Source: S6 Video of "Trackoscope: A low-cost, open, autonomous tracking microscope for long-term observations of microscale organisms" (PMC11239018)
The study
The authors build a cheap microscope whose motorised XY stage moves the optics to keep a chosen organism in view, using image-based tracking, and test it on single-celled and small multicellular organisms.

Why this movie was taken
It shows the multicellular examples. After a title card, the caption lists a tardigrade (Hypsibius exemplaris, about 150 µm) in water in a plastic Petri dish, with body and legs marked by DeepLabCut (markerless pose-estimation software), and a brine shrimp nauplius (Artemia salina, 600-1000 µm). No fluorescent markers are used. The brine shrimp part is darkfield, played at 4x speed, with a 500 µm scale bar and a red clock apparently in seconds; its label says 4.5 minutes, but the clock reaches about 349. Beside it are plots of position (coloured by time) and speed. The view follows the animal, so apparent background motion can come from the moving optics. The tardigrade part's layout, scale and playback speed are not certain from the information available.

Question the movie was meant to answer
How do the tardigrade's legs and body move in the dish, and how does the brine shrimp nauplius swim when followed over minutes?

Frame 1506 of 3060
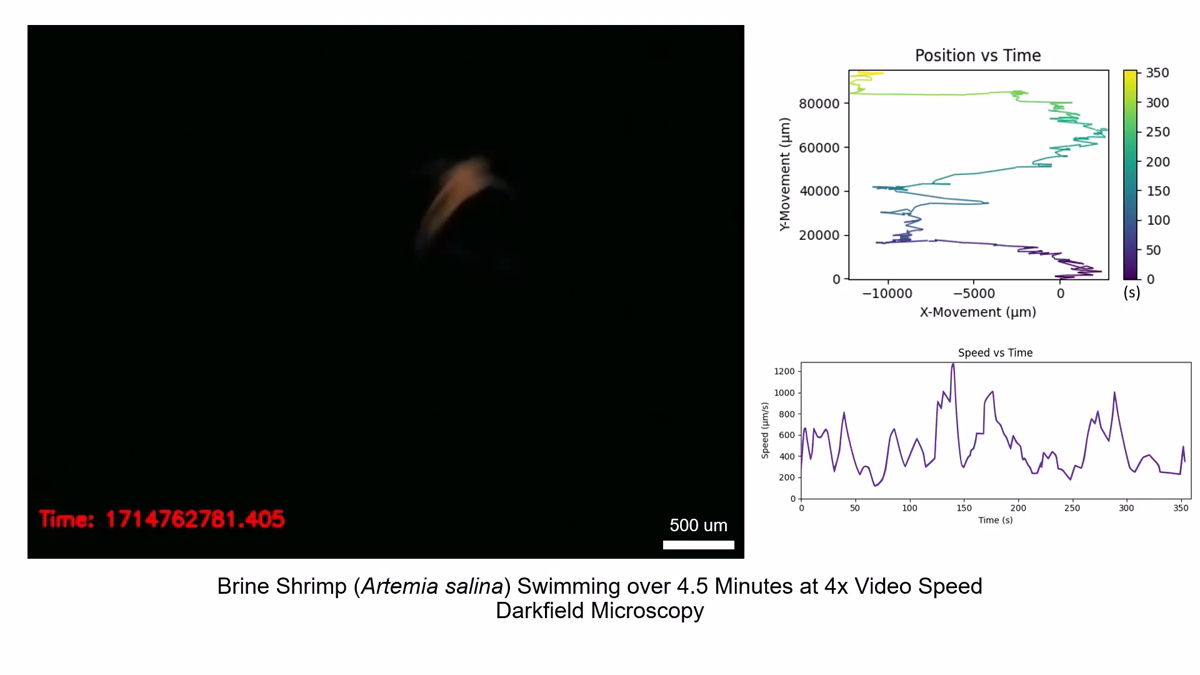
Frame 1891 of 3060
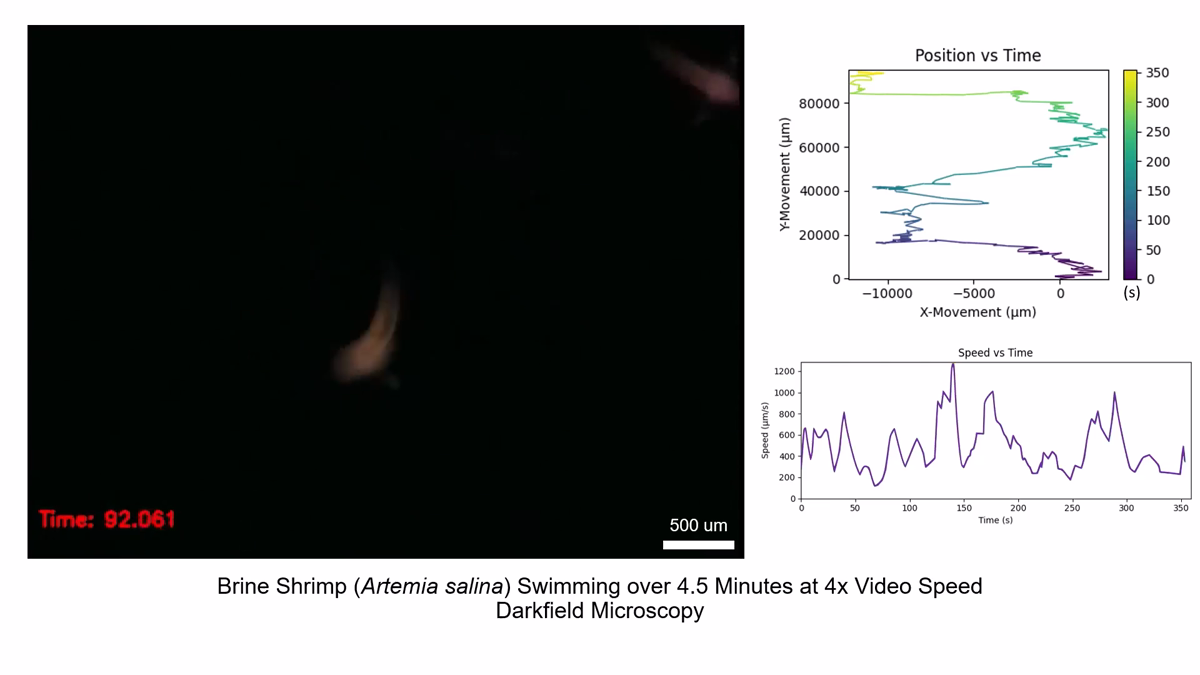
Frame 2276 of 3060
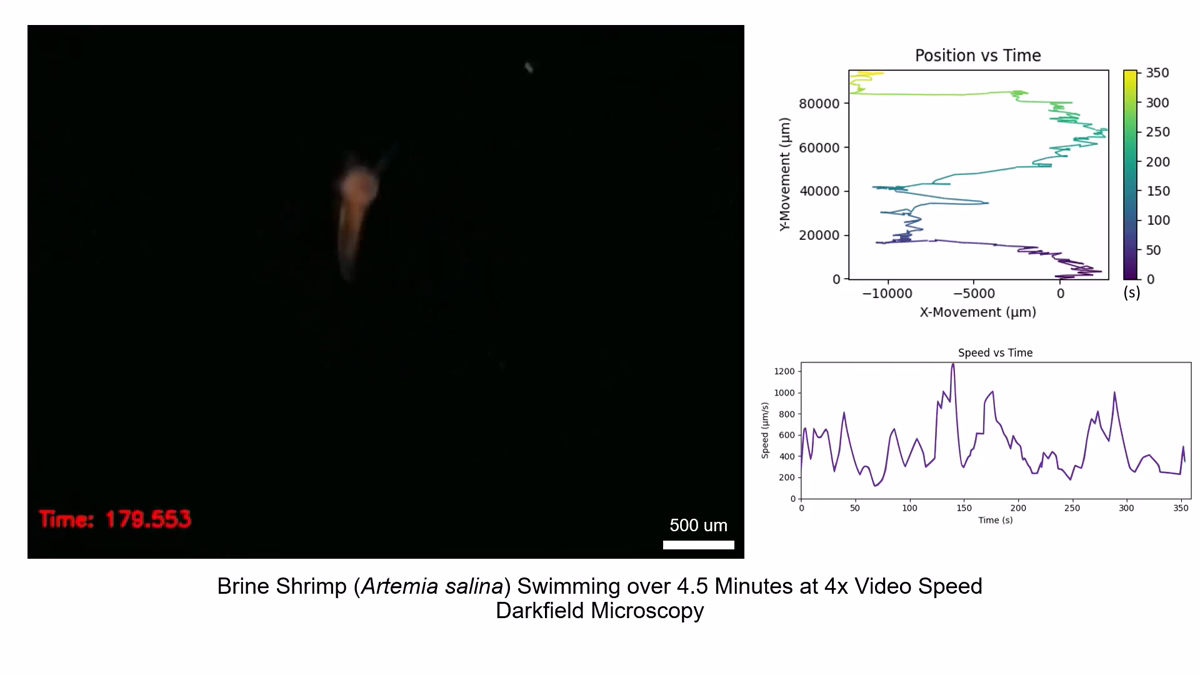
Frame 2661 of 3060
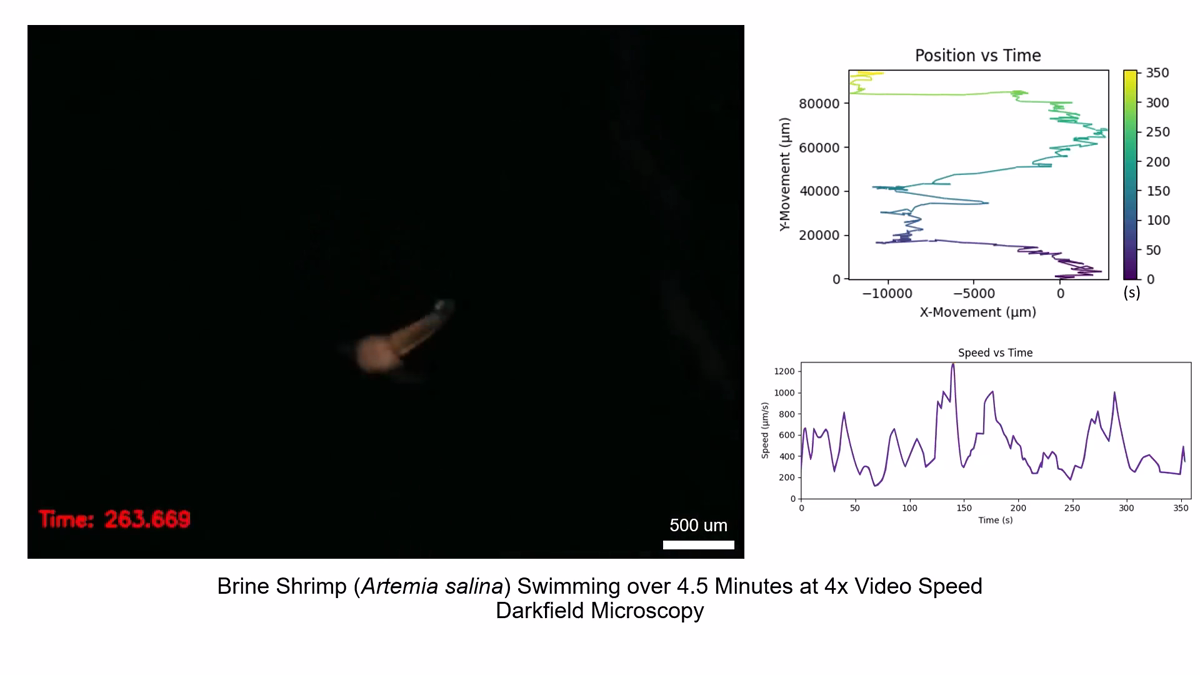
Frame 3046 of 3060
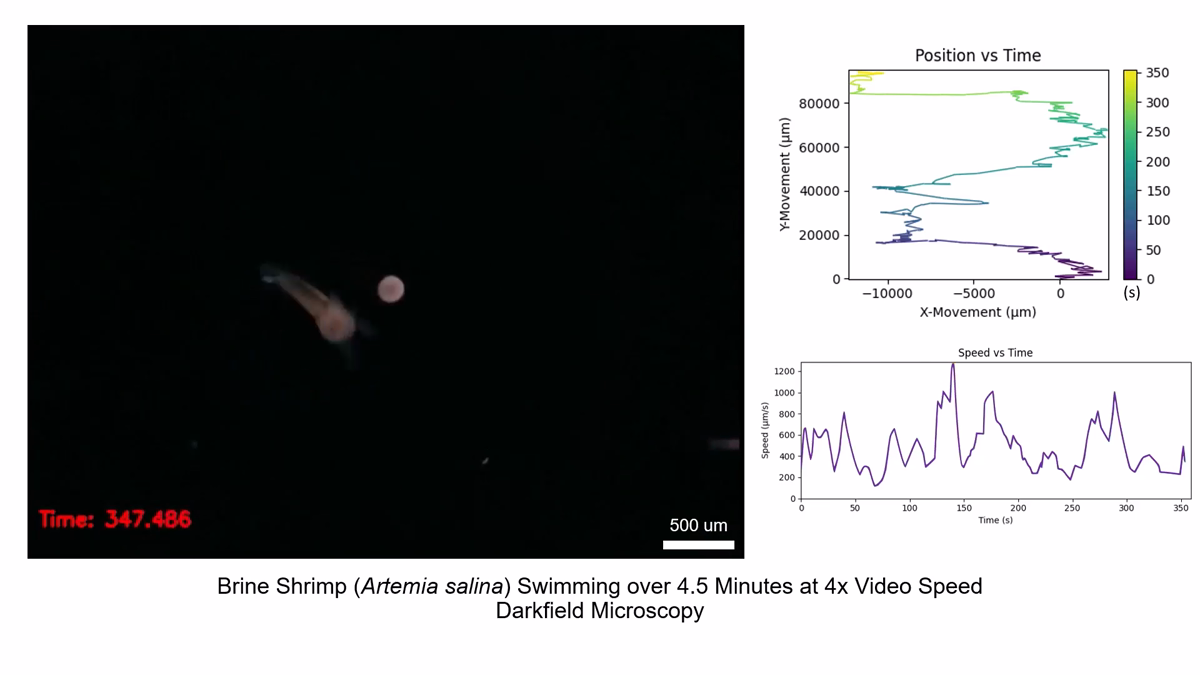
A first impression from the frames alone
Plotted long-axis travel exceeds movement past nearby objects; shared drift or a calibration error. Seen: the plot climbs about 95 mm along one axis despite constant looping. Between about 215 and 264 s the larva shifts only about 4 mm past a motionless neighbour while plotted position climbs about 12 mm. The near-horizontal run at about 289 s, roughly 9 mm along the other axis, agrees with the plotted speed, so any error may be confined to one axis. Inference: a water current could carry larva and passive neighbour together while the stage follows, or the long axis may be mis-scaled or the stage may slip. A travel of 95 mm is also large for common Petri dishes, but the dish used for this larva is not stated.

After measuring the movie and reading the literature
Brine shrimp plot overstates travel along one axis
In the one 64-second stretch of a 349-second track that could be checked against debris that stays put, the plotted path of a brine shrimp larva rose about three to four times as far along one axis as the larva really moved, while the other axis agreed, which points to a position-recording error and not a water current.

The cause could not be tested: the control code and position log were unavailable, and no fixed mark spans the track. What follows concerns one larva, one track and one well-checked stretch of 64 s out of 349 s.

The plot carries a larva under a millimetre long about 94 mm along Y while it covers only about 15 mm in X. The movie shows mostly looping. Between 195 and 260 s a small particle, a neighbouring nauplius and a defocused wavy structure come into view. Frames aligned on the neighbour hold the structure in place to 0.04 mm from frame 2449 to 2641, and a deliberate shift was recovered. The neighbour and particle keep their spacing within 0.09 mm in three of three frames. These objects serve as a local ruler.

Against it the larva rose 3.2 mm between 215.5 and 259.7 s, while the plot rose 8-9 mm. From 195.5 s, where the ruler is first the particle alone, it rose 5.4 mm against about 21 mm. In X the ranges agree, 2.9 and 3.4 mm. So the first reader's observation holds, and so does its suggestion that one axis is at fault. Shared drift is unlikely, because objects at different focus stay rigid and most tracks were made in 70 mm dishes. A floating raft or a sliding dish remains possible.

The form of the error is less certain. A plain Y stretch should produce drawdowns of 5.6 mm, but the plot retraces 1-1.5 mm by eye, although smoothing might hide more. Constant drift predicts 0.7 mm, too little, and Y also stalls at 275-298 s, but I did not measure the larva's own y motion there. An upward-biased count fits one part (7.6 against 8-9 mm) and falls short in the other (4.3 against about 12 mm), where timing is coarse. I favour a one-sided accumulating error at about 65%. The method allows it, since position is summed from commanded velocity and not measured.

One other track was measured: Spirostomum, by eye. It shows no such large excess, though plot y is 1.3-1.7 times video y. Video chords give a median speed of 471 um/s, near the reported mean of 515. But the plotted speed integrates to 21.5 mm where the video path is 28.4 mm, so the speed curve does not match the video in detail either.

The passages, figures and rebuttal I read do not mention the mismatch. This is an instrument artefact: the plotted route and net displacement of this track should not be reused without rechecking.

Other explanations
Pure Y scale error (about 3-4x): about 18%. For: the ratio exceeds 2.5 in both windows. Against: missing large retraces, and the ratio differs between windows. Position smoothing, which the speed curve suggests, could hide retraces.
Steady clock-like drift in recorded Y: about 5%. For: R2 0.98 of Y with time. Against: the plateau, with the caveat above.
Shared water current carrying larva and all references: about 5%. Against: objects at different focus stay rigid to 0.04 mm for about 40 s, and 94 mm exceeds the 70 mm dish used for most tracks. Loophole: a rigid floating raft, or the whole dish sliding.
Wrong scale bar: under 2%; X agrees, body length is right.
Real 94 mm excursion relative to the dish: under 2%.
Other: about 3%.

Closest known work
PMC11239018 (the only paper opened): same track; states the open-loop position sum but shows no check against fixed marks. Left as new: only the measured mismatch in this one track. PMC5854341 (abstract only): open-loop stepper stage with stated accuracy; no tracked animal. PMC8003060 (abstract only): Artemia franciscana speed in a fixed arena, no moving stage. Three searches; none of the listed titles and openings describes this error, which does not show it is unreported.

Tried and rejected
Cysts at 298-349 s as main reference: they separate by about 1 mm. Line-colour timing before about 210 s: too coarse. First blob pass cropped the panel top and was redone. Full-length dead reckoning: not run, the field is often empty. Upward-only counting: fits 215-260 s, falls short in 195-215 s. Claim that the speed curve confirms path length: dropped, since it integrates to less than the video path. Literal S3 Fig formula: lead only.

